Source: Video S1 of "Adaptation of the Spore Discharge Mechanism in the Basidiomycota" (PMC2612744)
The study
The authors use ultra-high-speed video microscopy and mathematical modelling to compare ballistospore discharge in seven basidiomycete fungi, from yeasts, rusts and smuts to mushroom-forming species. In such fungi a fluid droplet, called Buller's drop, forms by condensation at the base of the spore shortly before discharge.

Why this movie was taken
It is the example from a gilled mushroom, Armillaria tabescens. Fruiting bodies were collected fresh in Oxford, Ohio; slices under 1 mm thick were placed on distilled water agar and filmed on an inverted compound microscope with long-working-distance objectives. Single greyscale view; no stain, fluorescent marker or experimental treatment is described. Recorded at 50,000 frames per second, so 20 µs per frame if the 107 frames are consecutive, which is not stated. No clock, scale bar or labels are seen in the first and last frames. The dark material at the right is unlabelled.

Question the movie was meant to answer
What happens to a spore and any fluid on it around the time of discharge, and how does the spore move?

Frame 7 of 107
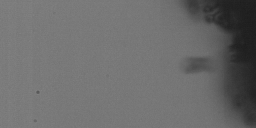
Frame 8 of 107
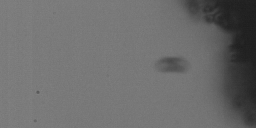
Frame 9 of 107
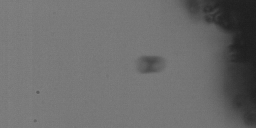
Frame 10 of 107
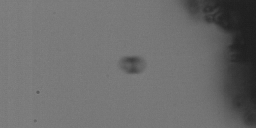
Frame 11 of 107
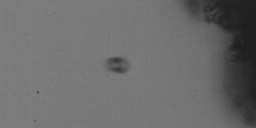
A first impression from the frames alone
The spore leaves the gill spinning, and the spin dies about three times faster than the forward flight. Seen in frames: the smeared outlines in frames 7-12 change shading and profile in a way a turning elongated body reproduces. The turns shrink (about 70, 60, 30 and 20 degrees per frame from frame 8 to 12), and pose is almost fixed by frame 15 while the spore is still travelling. Established knowledge: viscous drag stops rotation of a small sphere about 3.3 times faster than translation, and the estimated decay times (about 35 and 110 µs) agree. The background mentions only the drop and the spore's movement, so launch spin is an unexplained extra output. Confidence is good after frame 9 and lower before it because of motion blur.

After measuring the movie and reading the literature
One mushroom spore left the gill spinning fast
In the one mushroom launch filmed here, the spore was spinning at about fourteen thousand turns per second just after leaving its gill, and the spin died roughly three times faster than the forward flight, as air friction on a small ball would predict.

What could not be tested comes first. Only one Armillaria launch is available as a movie, so nothing here says how common or variable the spin is. The cause of the spin was not tested, three-dimensional tumble was not modelled, and the papers most likely to mention it could not be read.

A mushroom spore is thrown from its perch when a water droplet at its base snaps onto its side. In this launch (1 of 1) the spore also spins. Its first images are smeared, so I dragged the sharp image of the same spore along the measured path, with and without rotation. Without rotation the fit is poor (2.9-4.3 grey levels in frames 8-13); with rotation it is 1.6-2.1, against noise of 1.4. A non-rotating body allowed to stretch also fails (2.8-3.8). The orientation steps through 207, 135, 76, 47, 32, 24, 17 and 12 degrees in frames 8 to 15, and the blur inside the early exposures gives the same sense and similar rates. Simulated smears without spin return none.

The spin decays in about 40 us and the flight in 113 us. The ratio, 2.9, ranges from 2.4 to 3.35 with the fitting window, so it is compatible with the 3.3 of a sphere in viscous air without proving it. The flight decay implies a radius of 3.04 um, near the published spore size, and predicts a spin decay of 34 us. The damping is ordinary physics.

At frame 8 the spore turns about 14,000 times per second, holding 0.16-0.19 of its forward energy if it is a uniform rigid sphere. Larger values at take-off are extrapolated and I do not rely on them: frame 7 fits nearly as well at 80 as at 149 degrees per exposure. An off-centre push is the likely cause, but no drop is resolved before launch.

Measurements against: misfit stays above noise in the fastest frames; two of four global starts stopped at poorer fits; and the other Armillaria launch, Fig. 1c, shows only slight turning by eye, so fast spin may not be usual. In the one other movie, a rust, rotation improves the match in 4 of 5 frame steps; the fifth is inconclusive, and defocus prevents a decay measurement.

The source paper, the nearest one opened, treats forward flight only; its text, Figs 1-5, Table 1 and Fig. S1 contain no spin. Text S1 was unavailable. Searches found no report of ballistospore spin, which is weak evidence of novelty.

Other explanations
1) Blur of a non-rotating spore: rejected, RMS roughly 1.6-2.2 times the rotating fit in frames 8-13; simulated non-spinning smears give no spin. Under 1%. 2) Non-rotating spore that stretches or changes contrast (simple form of drop spreading or sloshing): tested, RMS 2.79-3.77, rejected as sole cause. A free change of internal drop position was not tested; sole cause 2%, contributor 30%. 3) Fixed pose in each exposure, changing between frames: still rotation; worse in frames 7-8 (2.46 vs 1.93; 2.16 vs 1.85), equal from frame 13. 4) Out-of-plane tumble or focus change: not modelled; sole cause 2%, a component is possible and would fit the leftover residual. 5) Opposite sense or half-turn pose: a secondary frame-8 minimum (2.50 vs 1.93) and, in frame 7, opposite sense at 2.54 against 2.15 on a coarse grid; globally worse. 6) Torque from the air rather than launch: disfavoured, turning is fastest in the earliest frames and only falls. 3%.

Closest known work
Nearest paper opened: PMC2612744 (source): same movie, same Stokes treatment of forward flight; differs in having no spin. What is left as new is a measured launch spin and its decay for one spore. PMC4624964 (opened, passages): same launch mechanism, only speed in those passages. PMC2528943 (opened, passages): high-speed fungal launches; the only hit concerns spinning capture discs. PMC4141788 (opened, passages): ballistospore genetics, no spin. PMC4698694 (abstract listing only): droplets jumping off-normal after coalescence; no spore. PMC7264325 (abstract listing only): seed catapult. Recalled leads, not read: Pringle et al. 2005 (Mycologia), Noblin et al. 2009, Liu et al. 2017; the id I tried, from memory, for the last was not in the collection. Any of these may already report spin. Rotational and translational Stokes damping is textbook.

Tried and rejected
Non-rotating smear, deforming non-rotating body, per-frame fixed pose, opposite and half-turn branches. Matching the attached spore to the extrapolated launch pose (134 deg) was inconclusive. Launch-instant energy and lever arm (0.5-0.6; about half a radius) withdrawn as a finding because frame 7 hardly constrains spin rate. 'Ratio equals 10/3' not claimed: 2.42-3.35. Rust decay rate not measurable. Could not be run: more Armillaria launches, 3D tumble, and the cause of the torque.

